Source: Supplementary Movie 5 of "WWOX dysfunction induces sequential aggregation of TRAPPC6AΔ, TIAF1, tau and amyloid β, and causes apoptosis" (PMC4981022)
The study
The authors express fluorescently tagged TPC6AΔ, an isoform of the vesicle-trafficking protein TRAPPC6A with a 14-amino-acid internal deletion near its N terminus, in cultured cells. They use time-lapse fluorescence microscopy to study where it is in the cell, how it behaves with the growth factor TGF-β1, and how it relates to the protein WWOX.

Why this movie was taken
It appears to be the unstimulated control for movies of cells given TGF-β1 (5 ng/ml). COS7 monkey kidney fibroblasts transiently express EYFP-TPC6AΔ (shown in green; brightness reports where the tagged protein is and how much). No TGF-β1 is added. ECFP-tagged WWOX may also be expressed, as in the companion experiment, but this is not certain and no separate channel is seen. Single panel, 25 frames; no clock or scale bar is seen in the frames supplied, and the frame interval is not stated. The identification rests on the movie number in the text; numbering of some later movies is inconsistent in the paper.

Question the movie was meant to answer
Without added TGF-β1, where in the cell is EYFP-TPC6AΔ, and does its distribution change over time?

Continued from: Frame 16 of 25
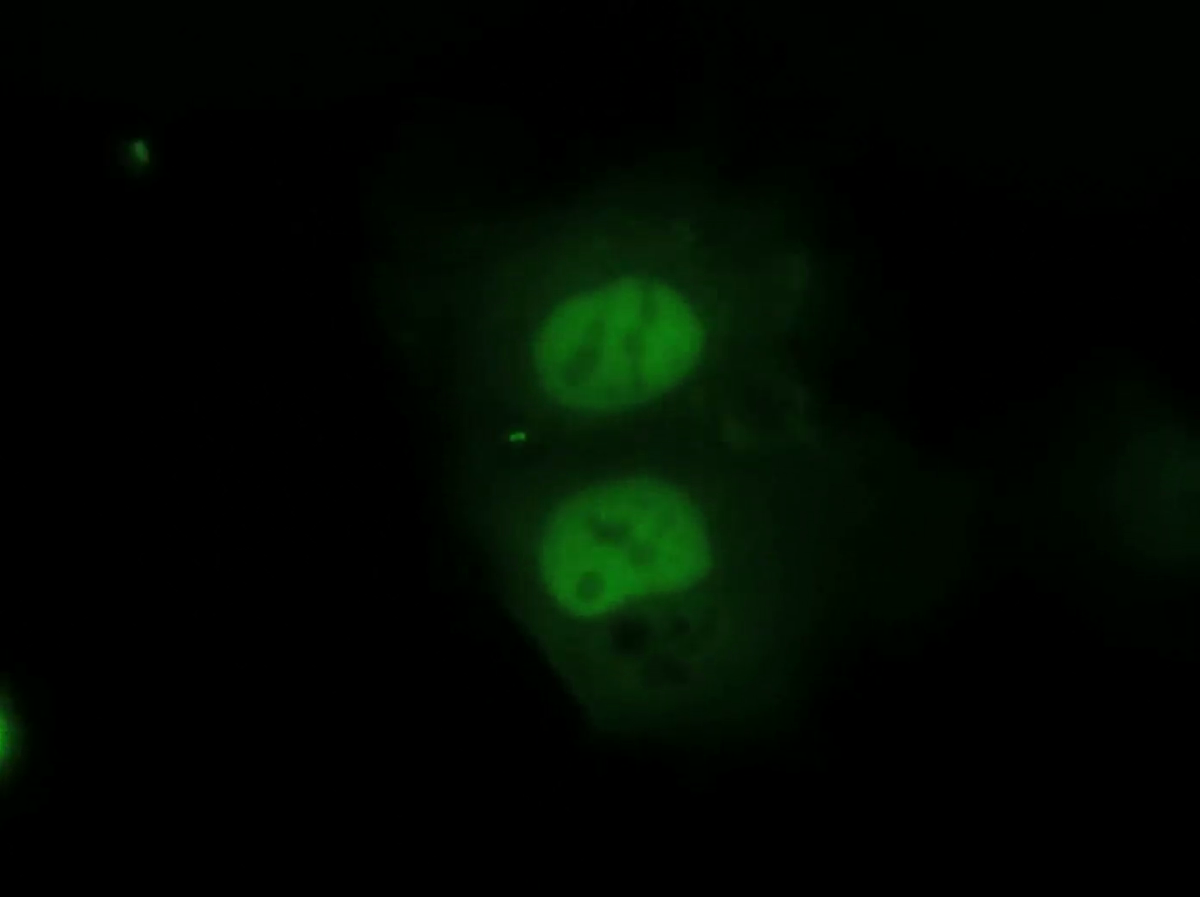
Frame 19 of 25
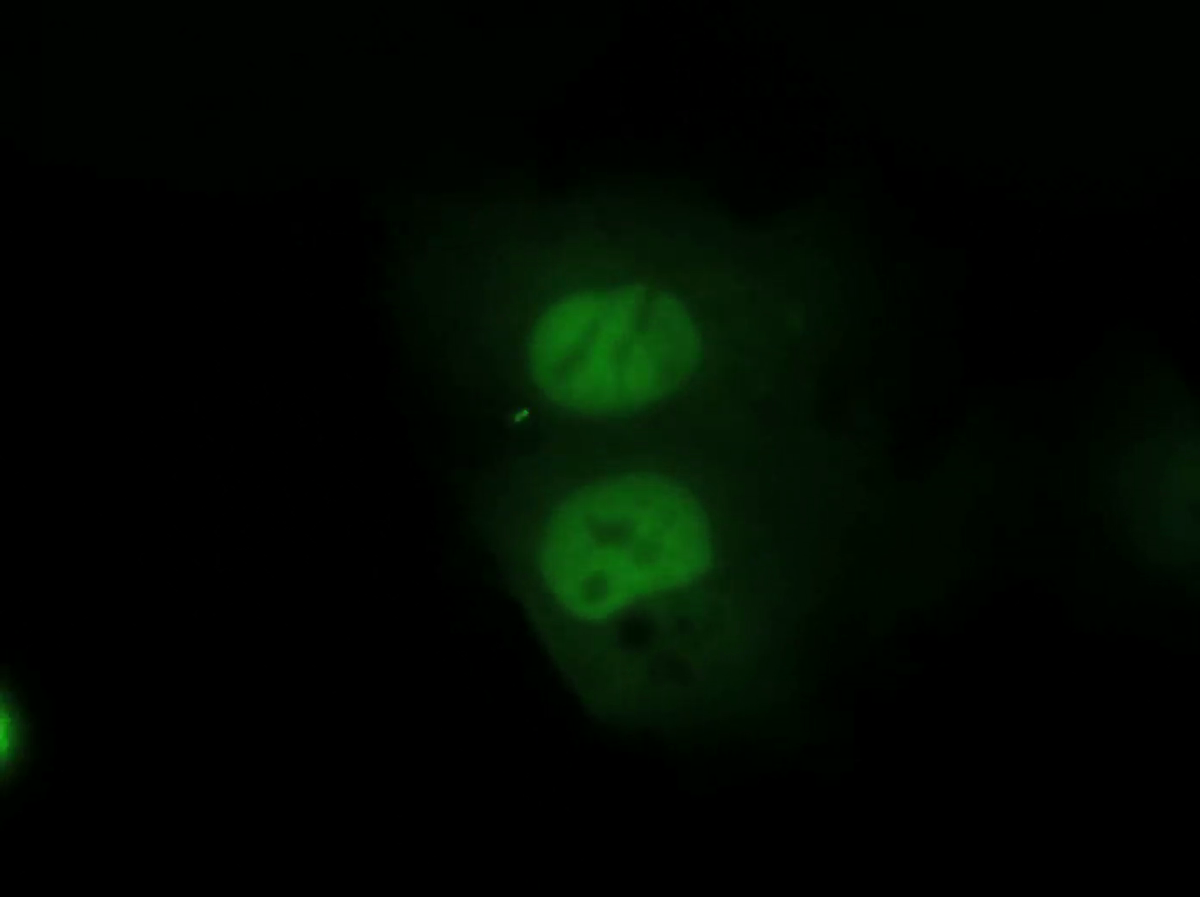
The upper nucleus is being deformed while it keeps its EYFP-TPC6AΔ. Its oblique streaks narrow and lengthen, and in the last frame the one that reaches the nuclear edge ends at a shallow notch. That favours envelope folds or grooves over nucleoli, probably creased by cytoskeletal forces, although a small tilt or focus change could add to the effect, and the notch is clear in only one frame. The lower nucleus keeps its rounded nucleolus-like gaps, still clearly dimmer than the nucleoplasm, while the dent facing the vacuole-like hole deepens, as if that side were being pressed or moulded.

The curved texture near the cell-cell border fades in the first step, so it was transient, as a ruffle would be, though drifting material is also possible. On the opposite side, cytoplasm thins around the paired particles as the nearby margin draws in.

The particles turn from side-by-side to oblique and move about a seventh of a nuclear width toward the upper nucleus, then pause. Turning together suggests that they are physically linked.

Both nuclei dim by several per cent while the cytoplasm near them barely changes and keeps the same share of the total. Without added TGF-β1 the protein shows neither nucleolar filling nor a net move outward.

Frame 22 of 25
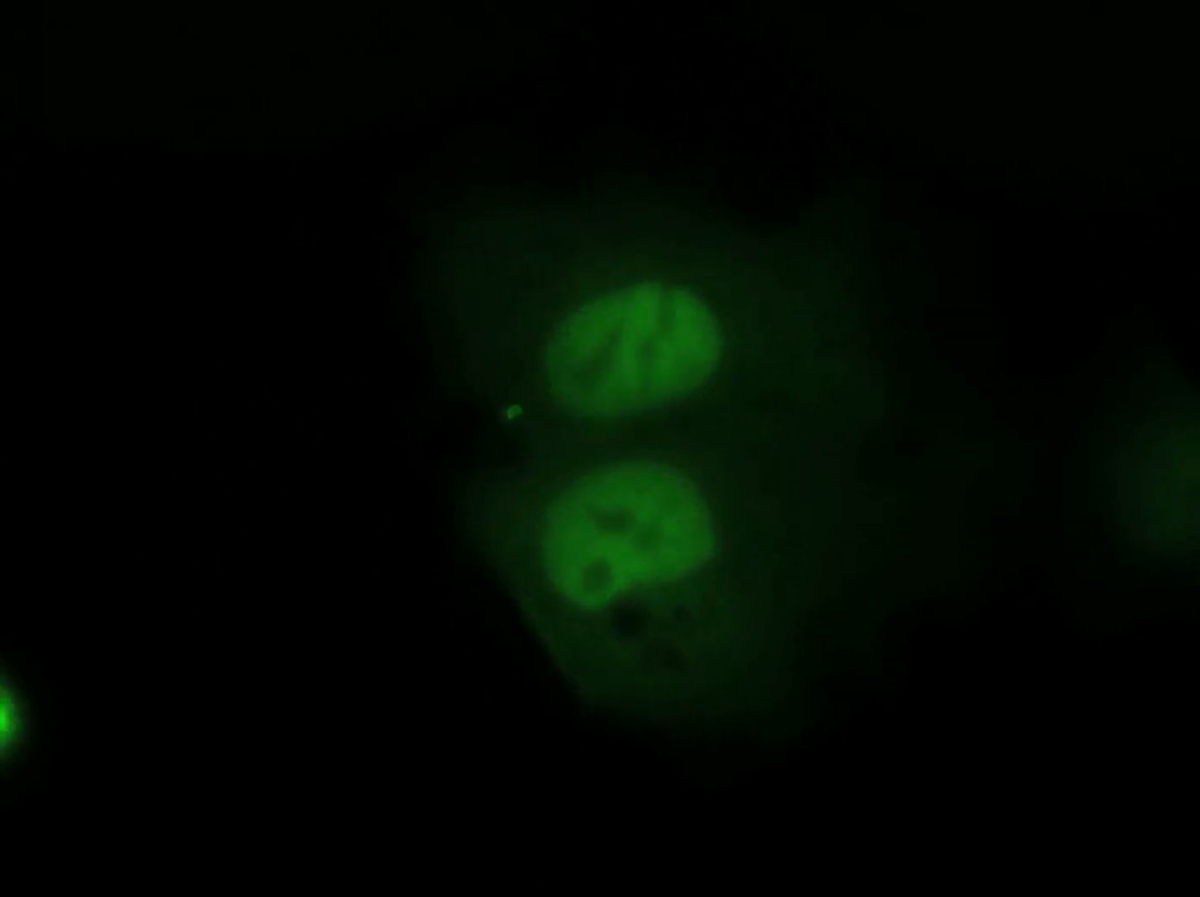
The upper cell is shifting to one side and taking its nuclear EYFP-TPC6AΔ with it. Its faint margin near the paired particles draws inward while its nucleus, mostly in the last two steps, tilts and slides about a tenth of its width away from that side. This fits rear retraction with the nucleus pulled along, probably by actomyosin. The nuclei also come closer together; the lower nucleus and its vacuole-like hole move together, but the distant bright cell shifts similarly, so field drift may explain their part.

The particles do not follow the retreating nucleus and now lie beside a darker notch between the cells. This lag fits material stuck to the membrane or substrate outside the cell, or left in the retracting edge, better than cargo moving with the nucleus. Their blending may be defocus.

The upper nucleus's notch smooths at once while its streaks remain, consistent with a shallow envelope crease relaxing or tilting. The lower nucleus keeps its dent facing the hole and its protein-poor gaps. Both nuclei dim by about a twentieth more, and the cytoplasm dims slightly too, so the balance between them holds.

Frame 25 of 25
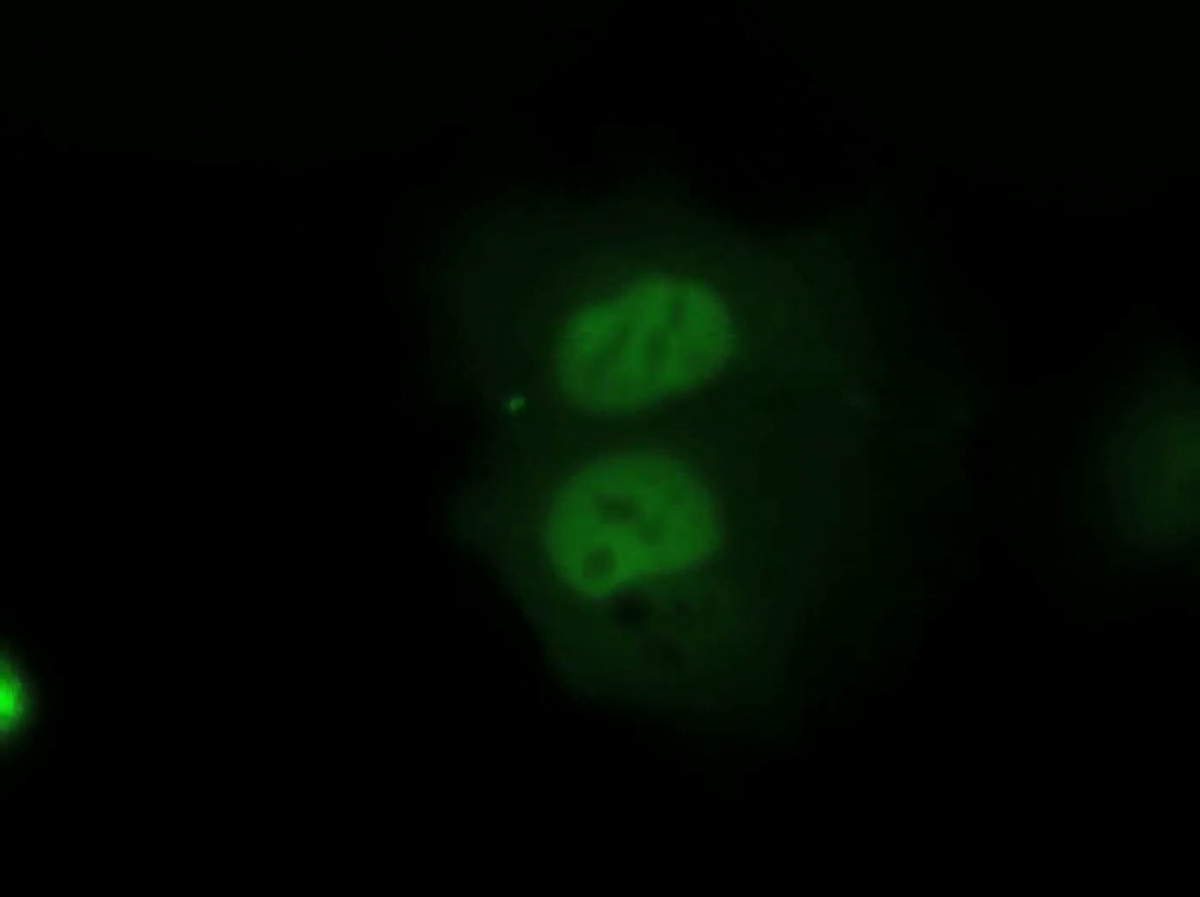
Through the last frame, the unstimulated cells keep EYFP-TPC6AΔ mainly in their nuclei while the upper nucleus deforms again. Its upper edge, on the side facing the retracted margin, caves inward slightly, mostly in the last two steps, while its streaks persist. This dent lies at a different place from the earlier notch, so it is a new shallow deformation, which fits a pliable envelope under changing cytoskeletal force, although tilt and softer focus could contribute. The nucleus itself hardly travels beyond the small upward drift shared by the lower nucleus, its vacuole-like hole and the particles.

The particles move little beyond that drift, giving no sign of active transport in this interval. Beside them, faint cytoplasm partly refills the dark notch between the cells, probably by renewed actin-driven spreading, while the lower cell's thin sheet on the opposite flank draws back from the dim neighbour. The bright cell moves further into view than drift alone explains, so it is probably motile.

Overall, nuclear enrichment survives crawling and deformation without added TGF-β1, and the nucleolus-like gaps never fill. The contrast with the cytoplasm has nevertheless weakened, because the nuclei have dimmed and broadened while the cytoplasm has not dimmed with them. Steady localisation could still conceal balanced import and export, and only two cells are seen well.

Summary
The two well-seen COS7 cells hold EYFP-TPC6AΔ mainly in their nuclei from frame 1 to frame 25, with fainter cytoplasm around them. Passive diffusion alone would not readily produce this contrast, so import, nuclear binding or slow export probably sustains it; the movie does not show which. Frame 2 is defocused; frame 3 is sharp. Between frames 3 and 25 the cells reshape their margins and shift their nuclei, probably through actomyosin and microtubule forces. The lower nucleus keeps its nucleolus-like gaps and becomes dented on the side facing a vacuole-like hole. The upper nucleus keeps oblique streaks, one of which meets a notch in frame 19 only, and its upper edge caves in slightly elsewhere by frame 25. A small paired particle moves partly with the nearby cell edge.

Both nuclei dim by about 40% while their outlines grow by about a third, so their summed signal falls by only about a fifth. The nearby cytoplasm does not dim with them, and the apparent nucleus-to-cytoplasm ratio falls from about 5:1 in frame 3 to 3:1 in frame 25. Real time is unknown.

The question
Without added TGF-β1, EYFP-TPC6AΔ is predominantly nucleoplasmic and remains so despite cell movement and nuclear deformation. It does not fill the nucleolus-like gaps, which stay at roughly 65–85% of nucleoplasmic brightness. That matters because TGF-β1 is reported to drive TPC6A and TPC6AΔ between nucleoli and mitochondria [PMC4650446]. In the paper's Supplementary Movie 4, whose treatment is not labelled in the frames, a similar dark nucleolus-like region becomes brighter than the nucleoplasm, so this signal can show such a change when it happens.

The distribution is not perfectly constant. The cytoplasm's share of the signal rises modestly, from about 41% to 44% between frames 3 and 8, then stays flat to frame 25 while both compartments lose about a fifth of their summed signal. The early rise could be a small leak, cell spreading or changing focus; the later part fits shared bleaching with flattening nuclei better than continuing net export. Out-of-focus light, uncalibrated brightness, possible WWOX co-expression and only two cells limit the conclusion, and steady localisation could hide balanced import and export.

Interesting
The upper nucleus lengthens by about 30% with little change in width, while the lower one grows both ways by about 17%. Spreading and flattening would thin the light path without protein loss; nuclear growth would dilute the protein. The broadening is well supported, its cause uncertain. Confocal volumes with a histone marker and a bleaching control would separate these explanations.

The lower nucleus's dent faces the vacuole-like hole and deepens as they lie close (frames 10–20), while the upper nucleus's streaks persist and reach its edge. These could be mechanical pressure and envelope folds. Confidence is moderate for deformation, low for its source. Lamin, nucleolar and membrane markers, with myosin or microtubule inhibition, would test this.

The particle near the nuclei resolves as a pair that reorients together (frames 16–19). Its sideways moves often match those of the cell edge (frames 4–16), but it is left behind as the upper nucleus retreats (frames 20–22). It could be linked vesicles, a protein aggregate or adherent debris; confidence in any identity is low. Faster imaging with endosome, Golgi and plasma-membrane markers, plus untransfected controls and nocodazole, would distinguish them.

